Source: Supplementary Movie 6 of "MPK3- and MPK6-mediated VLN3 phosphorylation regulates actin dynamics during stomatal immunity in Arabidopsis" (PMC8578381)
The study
The authors study villin3 (VLN3), an Arabidopsis actin-binding protein, in plant immunity. They ask whether the protein kinases MPK3 and MPK6 act on it, and whether this matters for actin filaments and for the closing of stomata (leaf pores).

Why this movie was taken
It is one of a set of test-tube assays with purified proteins; there are no cells. Preassembled actin filaments labelled with Oregon green (shown in grey) were attached to the cover glass of a flow chamber, and 1 nM VLN3 with 10 µM free calcium was perfused in. This reaction also contains MKK5DD, the kinase used elsewhere in the set to activate MPK3/6, but no MPK3 or MPK6 is listed. Other movies show actin with kinases only, VLN3 alone, VLN3 with activated MPK3, or mutant VLN3. Single panel, TIRF microscopy (only the layer near the glass is seen), one image per second; the printed clock runs from 0 to 39 s. When VLN3 arrived relative to the first frame is not stated. Scale bar 2 µm.

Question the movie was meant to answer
What, if anything, happens to individual actin filaments over time with VLN3 and MKK5DD present?

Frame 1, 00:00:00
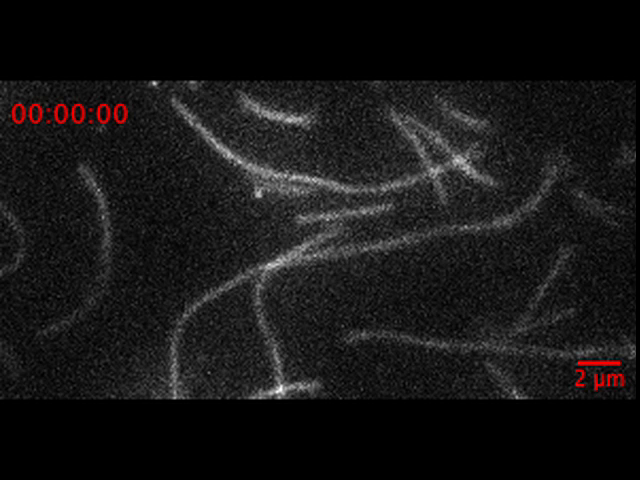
This is a minimal actin system: preassembled filaments held on glass, VLN3, calcium and the kinase MKK5DD. Each filament is a polar helix of actin subunits, normally stable over seconds unless a protein breaks it or subunits leave its ends. In other work, villins bind along filament sides, can bundle them, and, when micromolar calcium opens their gelsolin-like domains, can sever them and cap the new barbed ends; Arabidopsis VLN2 to VLN5, unlike VLN1, are thought to keep this calcium-responsive set of activities [PMC3426786]. At 10 µM calcium, VLN3 should be competent to sever. MKK5DD, an always-active MAPK kinase, normally phosphorylates MPK3/6; with neither listed here, the reaction probably tests what VLN3 does without that signal, and whether MKK5DD alone alters it.

At clock zero the filaments are mostly long and continuous. The lower long filament runs for more than 20 µm without an obvious gap, the arc at the left is about 9 to 10 µm long, and other neighbours run for several micrometres, so any severing so far has not fragmented the population. The few shorter pieces, about 3 to 5 µm, including one lying free between the two long central filaments, could be early products or simply how they assembled or were sheared during loading. Where filaments meet, the Oregon green signal brightens, as expected when two overlap; one frame cannot separate chance crossing from VLN3 bundling. Severing would appear as a new gap within a continuous filament, whereas depolymerization would shorten it from an end.

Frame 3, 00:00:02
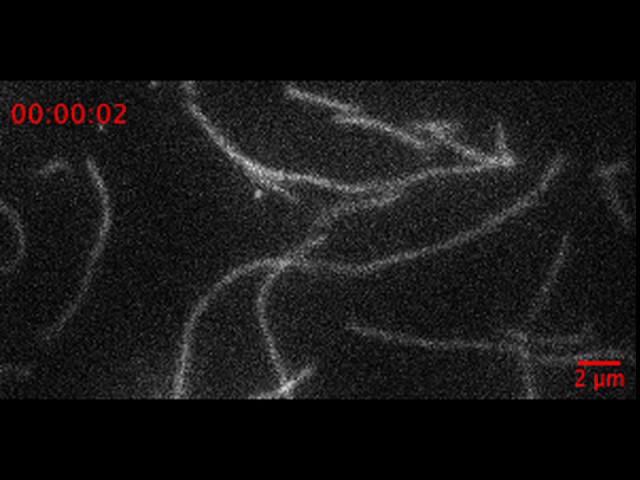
The filaments are bending and swinging with thermal motion, and none shows a clear break. They are tethered more loosely than my first note implied: the long filaments change curvature each second, while shorter ones shift and turn between anchor points. Both long central filaments stay continuous, and the curved filament at the left keeps its length, so neither severing nor end loss is detectable here.

The contacts between filaments are informative. The short filament between the two long ones swings into line with its neighbours, and a side filament lies against the upper long one, locally brightening the Oregon green signal. A second later that side filament has splayed away again. Such reversible contact suggests chance overlap or weak binding rather than stable VLN3 crosslinking, although longer-lived bundling elsewhere is not excluded.

A short piece that appears near the upper end of the left filament probably drifted into the TIRF layer, since that filament did not visibly lose a segment.

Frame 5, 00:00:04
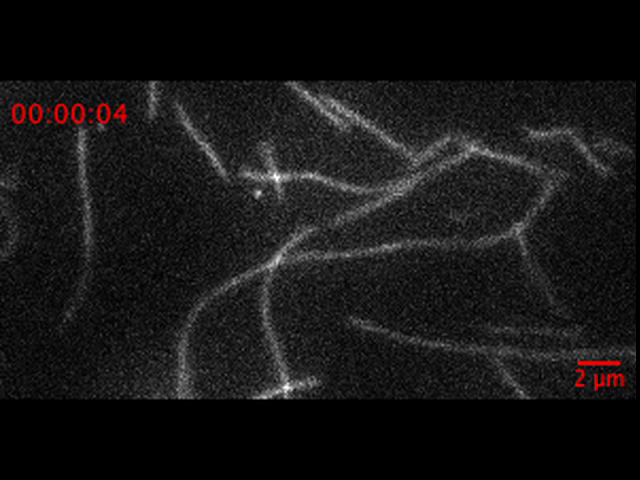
VLN3 has probably made its first clear cut here: the upper long filament, still continuous at 3 s where the authors' arrowhead marks it, is in two pieces at 4 s. The break lies mid-filament, leaving a left fragment of about 4 µm and a gap of roughly 0.7 µm. Losing that much polymer would remove some 250 subunits in a second, far faster than actin normally depolymerizes, so the filament most likely snapped and its freed ends drifted or relaxed apart.

This fits calcium-activated severing, in which villin weakens contacts between neighbouring subunits, and suggests MKK5DD alone does not prevent it. One break cannot exclude mechanical or light-induced damage, and VLN3 itself is not labelled.

The side filament near the break now apparently crosses the right-hand fragment, supporting loose overlap rather than stable bundling. The lower long filament stays continuous while bending, and gaps beside the short central filament open and close as it swings, so I would not count those as cuts.

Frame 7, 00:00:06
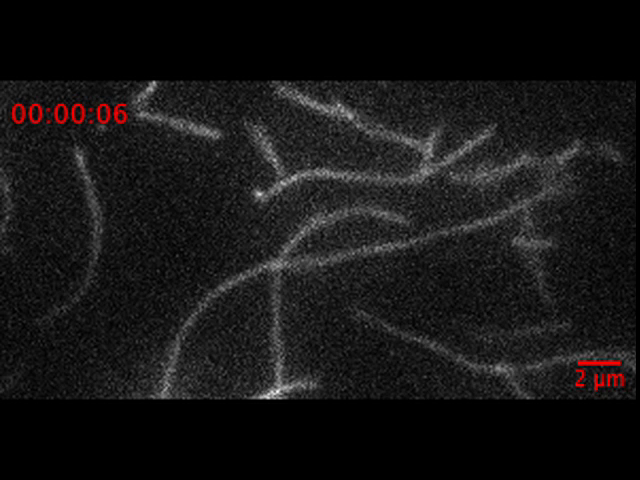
The cut in the upper long filament holds, which strengthens the case for true severing. The left fragment swings up and away from its former partner, so the two facing ends, 0.7 µm apart at 4 s, are nearly 1 µm apart at 5 s and over 3 µm apart by 6 s. Bending or a brief lift out of the TIRF layer would not carry the ends apart like this. The fragment stays about 4 µm long throughout, so its new end is not losing subunits measurably, and nothing rejoins it, as would be expected if villin caps the barbed end it creates, though a cap is not visible here.

Below, the filament that crosses the lower long one seems to gain a long upper arm of about 7 µm, sharply bent at 5 s and a smooth arc at 6 s. This is probably two filaments meeting end to end: the crossing filament reached only about 2.5 µm past the crossing at 4 s, and the short central filament beyond it was about 4.4 µm long and separate, so the two add up to the arm. The bend sits where they would join.

The lower long filament stays uncut, and neighbouring contacts still open and close, consistent with sparse severing at 1 nM VLN3.

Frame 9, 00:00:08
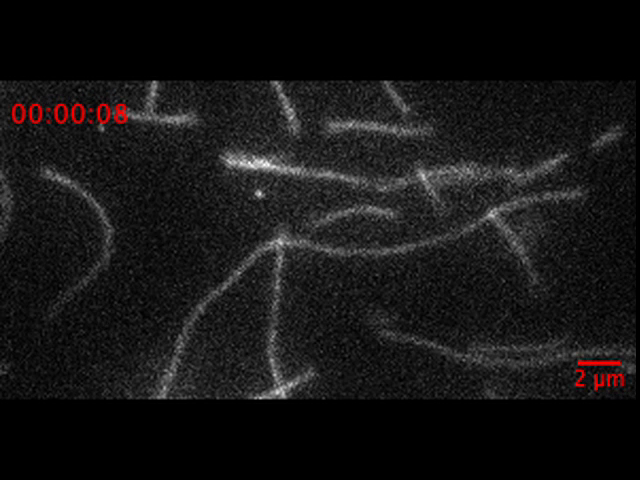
VLN3 has probably nicked off the tip of the lower-right filament, where the authors' arrowhead points. At 7 s the signal narrows about 1.4 µm from the filament's free end. At 8 s the main filament stops near that point and the tip is a faint, tilted smear beyond it, probably a short piece beginning to tumble away. A cut this near an end frees so little polymer that it could be mistaken for shortening, but more than 1 µm is lost in about a second, far faster than actin normally depolymerizes.

The arm on the crossing filament comes apart at 7 s, but this is probably not a cut. It separates into a stub of about 2 µm and a piece of 4 to 5 µm, close to the lengths of the crossing filament's end and the short central filament before they met. They most likely touched end to end for two seconds and let go; severing exactly at that join is possible but not needed. The stub is barely visible at 8 s, perhaps folded onto the crossing or lifted out of the TIRF layer.

The long top filament also resolves into two, as expected since two filaments already lay side by side there at 4 to 5 s. The left fragment of the upper filament remains detached, and the lower long filament stays intact.

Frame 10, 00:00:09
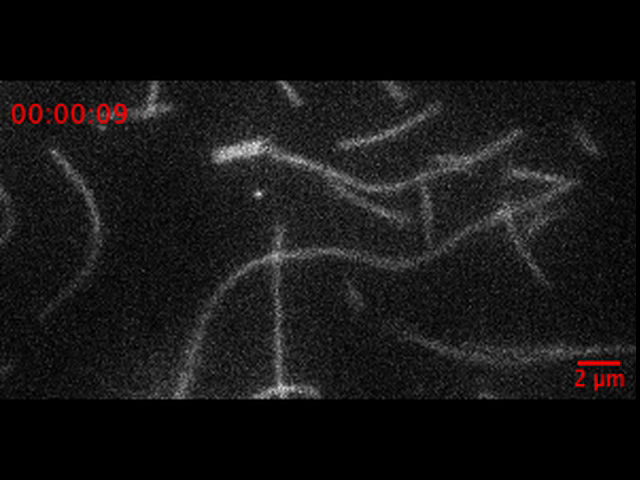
The broken ends now move apart, which supports true severing at the lower right. A free piece of about 1.2 µm lies well beyond the filament's tip, close to the 1.4 µm that ended at the narrowing at 7 s, so the tip was probably cut off whole, not depolymerized.

Elsewhere filaments are mainly swinging and touching. The crossing filament's upper end is visible again, projecting about 1.5 µm past the crossing, so it had probably folded or lifted out of the TIRF layer at 8 s. The short central filament has swung up onto the upper long filament. It is still about 4 µm long, so neither end is losing subunits measurably.

The upper filament seems to lose reach at its right end, where a separate 3 µm strand now lies nearby. Several short strands were overlapping there, so one of them letting go explains this at least as well as a cut. The bright, thick stretch at the left end is probably one or more short strands, such as the side filament, lying along the upper filament; it has lasted two seconds, so weak bundling is possible. The lower long filament bends strongly but stays whole.

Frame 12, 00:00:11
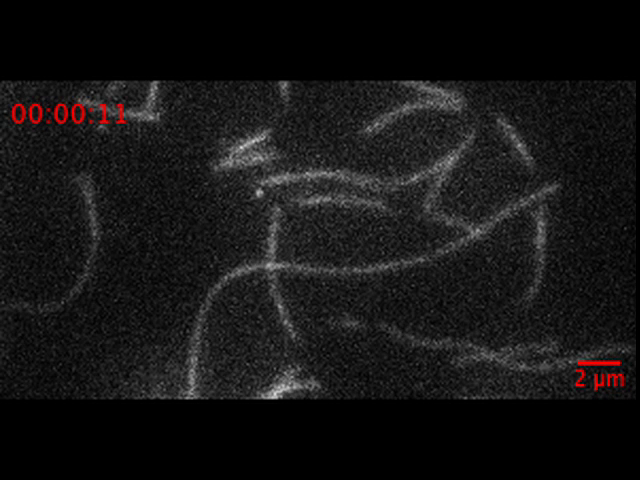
The filament crossing the lower long one comes free at its base between 10 and 11 s, probably by a VLN3 cut close to the bright polymer below, or by release from it. At 10 s it runs into that polymer and is nearly 8 µm long; at 11 s it is about 6.4 µm long and a gap of about 1.5 µm separates its lower end from the polymer. The missing length may remain there as a stub. Its top extends further past the crossing, from about 1.5 to nearly 3 µm, most simply because the loosened filament slid, since fast growth is unlikely here.

The upper filament's bright left end opens into two strands of 2 to 3 µm. This is probably not a cut: a short side filament already lay against this end, and the upper filament now ends near where it did at 6 s, before the bright stretch formed. Opening into separate strands fits a few overlapping or loosely bundled filaments rather than a tight VLN3 bundle.

The short central filament lying on the upper one also swings off, still 4 to 4.5 µm long, supporting reversible contact and stable ends. The left arc keeps its length and the lower long filament remains uncut, so breakage is still sparse with MKK5DD present.

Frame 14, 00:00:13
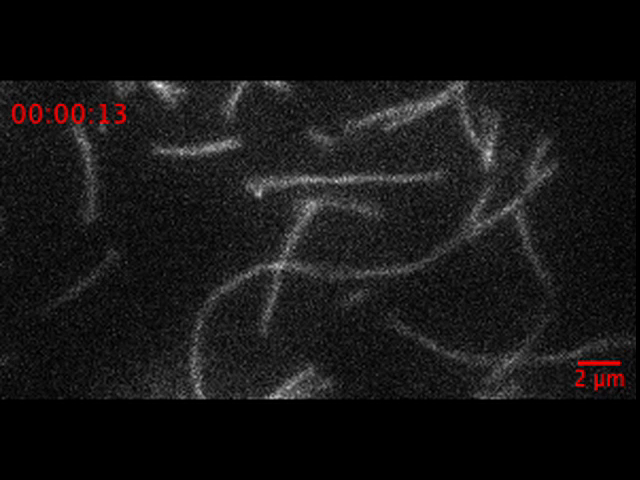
VLN3 has probably cut the left arc, the cleanest severing so far. The arc is still one filament of about 9.5 µm at 11 s. At 12 s it bends sharply where the authors' arrowhead points, and by 13 s it is two pieces of roughly 4.5 µm whose facing ends have sprung about 2 µm apart. The lengths add up, and the arc had been a single filament since the start, so it broke internally and its ends recoiled rather than losing subunits. The kink came just before separation: either the filament was already partly severed and hinged there, or bending strain helped VLN3 finish the cut.

Earlier breaks hold. The filament crossing the lower long one swings its free base sideways at constant length, a little over 6 µm; at 13 s the short central filament rests end to end on its top, so the pair looks like one kinked filament. The 1 µm tip piece at lower right stays detached. At 12 s a strand rising from below meets the free lower end of the filament hanging on the right, which ended in open space at 11 s. These two now look like one long filament but are probably only touching. The lower long filament remains whole.

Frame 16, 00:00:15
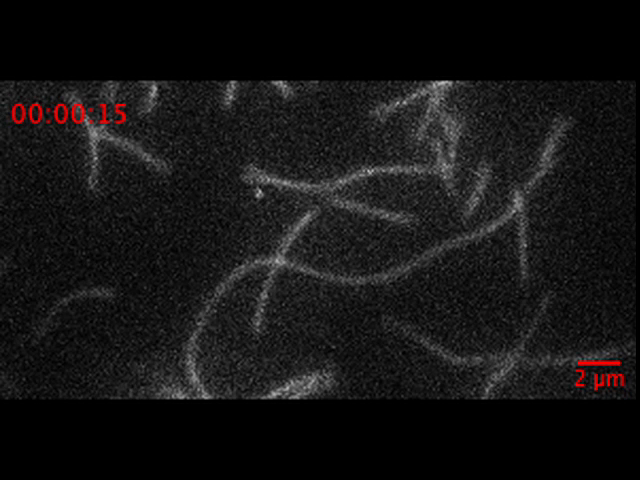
No new cut is convincing here; filaments that had touched end to end come apart, which shows how easily contact can mimic severing. The filament hanging on the right and the strand rising from below look like one bent filament of nearly 10 µm at 14 s, then separate by 15 s with about 1 µm between their facing ends. The hanging filament was already a separate piece of about 4 to 4.5 µm with a free lower end until 11 s, and it is again about 4.1 µm now. The bend between them was therefore most likely the join, not strain within one filament, and the parting needs no VLN3.

The same happens at the crossing filament: the short central filament leaves its top and meets the upper filament instead. At the end of the lower long filament, a separate strand of about 2 µm lying close by at 14 s swings into line with its tip by 15 s, so the filament appears to reach almost 5 µm past the hanging filament. A short side filament likewise releases from the lower long one, so these contacts look reversible rather than bundled.

The left arc's halves remain separate, which marks a real cut, and the lower long filament stays whole.

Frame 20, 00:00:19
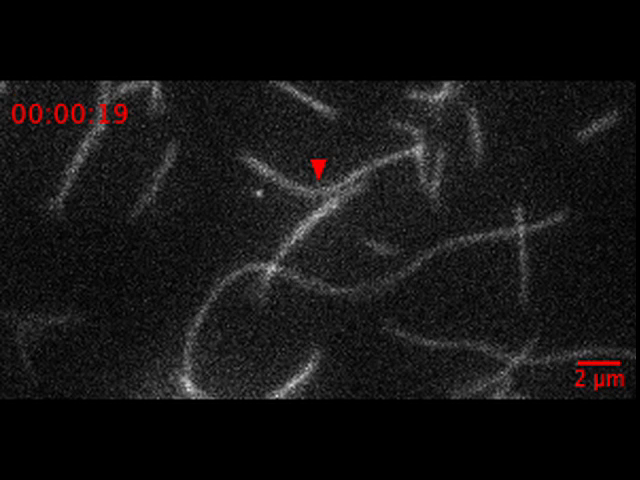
The upper filament bends sharply where the authors' arrowhead points, and may be about to break. Through 18 s it runs as a gentle curve; by 19 s its two arms meet at an angle but are still joined, with a total length of about 9.5 µm. As in the left arc, this could be a hinge already partly severed by VLN3, or a place where bending strain will help it cut.

The lower long filament probably stays whole. Its reach past the hanging filament falls from nearly 5 to about 2 µm between 15 and 16 s, while a 2 µm strand appears nearby, then tumbles and drifts at constant length. That strand matches the one that lay separate beside the tip at 14 s, so it most likely touched the end for a second and left.

The short central filament of about 4 µm swings down onto the filament crossing the lower one, parts from it at 18 s, and lies along it again at 19 s, brightening the Oregon green signal. Such reversible alignment argues against tight bundling. Short, mobile pieces are now more common, as continued severing would produce, though some have probably drifted in.

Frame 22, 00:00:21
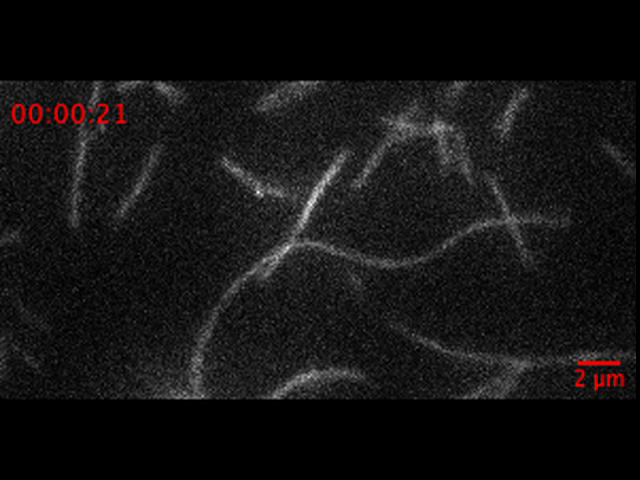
VLN3 has probably completed the cut that the sharp bend in the upper filament foreshadowed. By 20 s the two arms no longer meet. The left arm ends against the filament crossing the lower one, while the right arm begins nearly 2 µm farther along it. By 21 s both cut ends have swung clear, about 3 µm apart on either side of that filament. The pieces, about 3.8 and 5.4 µm, account for the original 9.4 µm, so this was internal breakage rather than subunit loss. It is the second clear cut, after the left arc, to follow a sharp bend at the same place, so strain and villin may act together. In other work, cofilin also severs bent stretches of filament more readily [PMC10111394]. I cannot say which comes first here.

The crossing filament stays about 7 µm long and brighter along its upper part, probably because the 4 µm piece still lies on it. That contact has now lasted about two seconds, so weak bundling is possible. The lower long filament has no new break, and a fragment of about 1 µm, perhaps the tip cut from the lower-right filament, drifts across it without attaching.

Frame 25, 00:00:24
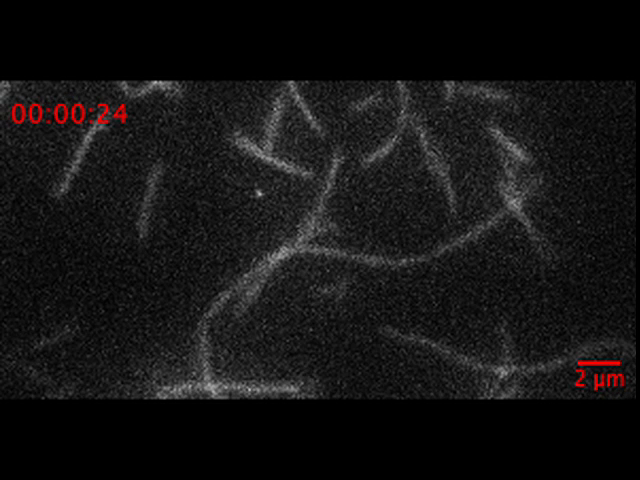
The upper filament's two arms stay over 2 µm apart, so its cut is lasting, and the left arm keeps its length of about 4 µm over three seconds, so its new end remains stable.

The lower long filament shows no clear new cut. Between 21 and 22 s its tip, about 2.7 µm beyond the crossing with the hanging filament, disappears from view. Removing that many subunits in a second again rules out ordinary depolymerization, and no freed piece appears. A faint haze rises from the junction through 24 s, so the tip has more simply swung up beside the hanging filament or tilted out of the TIRF layer.

The weak bundling I suggested loosens at 22 s. The 4 µm piece splays from the crossing filament, briefly lines up with the upper filament's swinging right arm, then parts from it by 23 s and probably slides down past the crossing. This mobility argues against firm VLN3 crosslinks.

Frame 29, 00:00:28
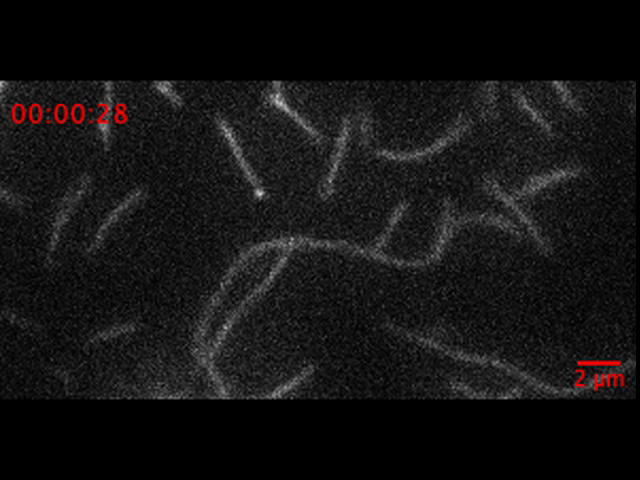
VLN3 has probably cut the lower long filament between 27 and 28 s, near the authors' arrowhead just before it reaches the hanging filament. At 27 s it still reaches that filament in a smooth line. By 28 s its last 2.7 µm turns sharply up as a free arm that ends in open space, and a separate strand of about 3.5 µm lies between this arm and the hanging filament. The filament had reached about 2 µm past the hanging filament at 25 s, and the arm and strand together roughly account for the earlier length, so an internal break fits, with the freed end swinging away. The strand meets the arm below its tip rather than at its end, which fits two separate filaments better than a fold, though a hinge at that contact cannot be excluded from one frame.

The tip that faded from view at 22 s is visible again at 25 s, so the filament had not been cut there.

The crossing filament's upper part separates at 26 s, but the resulting lengths, near 4 and 6.5 µm, resemble the two filaments that had overlapped, so they may simply have slid apart. The longer strand aligns closely with the lower filament, then bows away by 28 s while touching near both ends. Weak bundling is possible, but the contact still opens readily.

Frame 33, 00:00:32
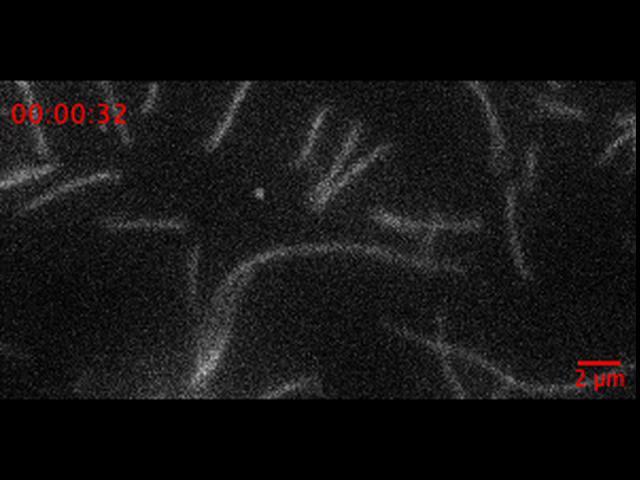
VLN3 has probably cut the lower long filament a second time, between 29 and 30 s. At 29 s polymer seems to run unbroken to the hanging filament again, but the stretch beyond the authors' arrowhead is visibly double and nearly twice as bright as a single filament. The freed arm from the previous cut has therefore probably swung down alongside the detached strand rather than rejoining it. By 30 s the filament ends near the arrowhead, about 2.7 µm short of its earlier end. A short strand of just over 2 µm, about the length of the lost arm, stands free nearby, and the detached strand of about 4.4 µm still touches the hanging filament. The lengths fit two successive breaks from the same end. The main filament's new end does not retreat by 32 s, so breakage without rapid subunit loss still fits best.

The detached strand has let go of the hanging filament by 32 s and lies free and straight, partly overlapped by a short strand. The hanging filament meets another strand end to end at 31 s, then parts, still about 4.5 µm long.

The companion strand that had bowed away closes back against the lower filament's left arm, and by 32 s the two merge into one thicker, brighter stretch. Contact lasting several seconds makes weak bundling more plausible, but overlap alone could look the same.

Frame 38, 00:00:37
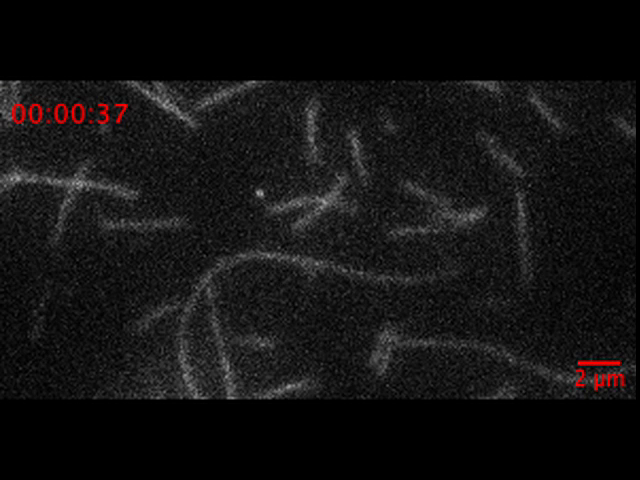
The lower long filament shows no new cut here, and its behaviour separates bending from breaking. By 35 s it folds into a deep S, yet it relaxes by 37 s at roughly its earlier length, about 18 µm. Curvature alone therefore does not break it; the sharp bends before earlier cuts may have been partly severed hinges. Its cut end does not measurably retreat, and the piece that broke off stays free at 4 to 5 µm, so rapid subunit loss remains unlikely.

The companion strand splays from the left arm by 33 s and afterwards touches it mainly near its upper tip, which weakens my suggestion of bundling at 32 s. The short central strands likewise align, overlap and separate.

Above the freed piece, the hanging filament stays uncut: it is still about 4 to 4.5 µm long, as it has been since early in the movie. Short strands that had lined up with its upper end have moved off, and others there meet end to end at 36 s and separate by 37 s. Such chance contacts can mimic both one filament and its severing.

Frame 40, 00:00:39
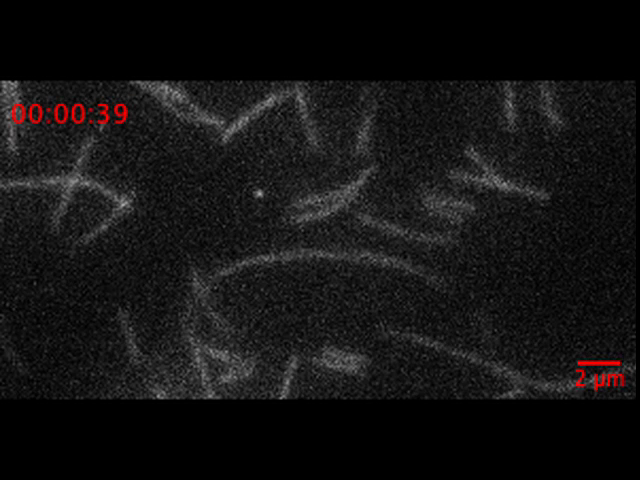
VLN3 may be completing one more cut in the lower long filament as the movie ends. At 38 s the filament turns a tight corner where its left arm meets the main span, and by 39 s the span is a smooth, relaxed arc of about 12 µm, while a steep, straight arm projects slightly past its end. That fits an internal break releasing bending stress, but the companion strand overlaps here and could be the steep arm, and the ends still nearly touch, so a hinge is equally possible with no later frame.

Elsewhere, short pieces keep meeting and parting: several at the top line up end to end in a zigzag, and the lower-right filament releases a short strand. Such brief contacts still argue against firm bundling.

Most visible filaments are now pieces of roughly 2 to 5 µm, consistent with sparse, cumulative severing without rapid loss from the ends, though some have drifted in. MKK5DD, with no MPK3/6 listed, evidently does not abolish breakage; this movie alone cannot show whether it changes the rate.

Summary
Calcium-activated VLN3 probably severs these actin filaments at a low rate, turning several long polymers into shorter, mobile pieces. At 0 s the longest filament runs for more than 20 µm and others for about 9 to 13 µm, bending thermally between loose tethers. Six probable internal breaks follow, each at an authors' arrowhead: the upper filament at 3–4 s, the tip of the lower-right filament at 7–9 s, the left arc at 12–13 s, the upper filament again at 19–21 s, and the lower long filament twice, at 27–28 s and 29–30 s. The base of the crossing filament may also be cut at 10–11 s. In the best cases the fragment lengths add up to the parent length (9.4 µm into 3.8 and 5.4 µm for the upper filament), and the new ends swing apart without measurable shortening, so subunits were not rapidly lost. Several other apparent breaks, including the crossing filament's arm at 7 s, the hanging filament at 15 s and the lower filament's tip at 16 s, were more likely separate filaments that touched end to end and parted. By 39 s most visible pieces are 2 to 5 µm, although a smooth arc of about 12 µm remains.

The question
With VLN3, calcium and MKK5DD present, individual filaments break internally, one site at a time, over tens of seconds. The movie answers what happens fairly clearly but the cause only partly. The left arc shows it best (11–13 s; one filament from 0 s, halved by 13 s), supported by the upper filament (3–6 s and 19–21 s) and the lower long filament (27–30 s). In the paper's other movies, actin with activated MPK3 but no VLN3 keeps long continuous filaments for 39 s with no marked break, which makes light damage or strain alone less likely here. VLN3 alone also breaks filaments sparsely, with about four marked breaks, whereas VLN3 with activated MPK3 has about twenty, and little filament is left in view by 39 s. MKK5DD alone therefore neither abolishes VLN3 severing nor reproduces the strong fragmentation seen with activated MPK3. These are single fields with different filament densities, and marked breaks may be only examples; a small effect of MKK5DD needs replicate counts per micrometre per second. VLN3 is unlabelled, so its presence at each cut is inferred.

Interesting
1. A sharp bend precedes separation in the left arc and in the upper filament at 19–20 s. Strain may help VLN3 cut, as reported for cofilin on bent filaments [PMC10111394], or the bend may be a partly severed hinge. Confidence is low to moderate: these are two cases, and the lower filament survived a deep S at 35 s. Faster imaging of labelled VLN3, with curvature measured before breaks and in controls, could separate these.

2. New ends show no measurable shortening over several seconds; the left fragment of the upper filament stays near 4 µm from 4 to 13 s. VLN3 might cap barbed ends, but confidence is low: ordinary subunit loss could be too slow to resolve here. Longer recordings, or adding monomers labelled in a second colour, would show whether cut ends shrink, grow or stay blocked.

3. Filaments repeatedly align and part, side by side or end to end, including the companion strand near the lower filament's left arm (28–37 s) and the hanging filament with the strand below it (12–15 s). At 1 nM, VLN3 probably forms few firm crosslinks; I am moderately sure, though weak bundling is possible. End-to-end contacts also matter for counting: a break should be scored only where the parent was seen as one filament beforehand. Titrating VLN3 with and without calcium, and comparing contact lifetimes with actin alone, would test this.

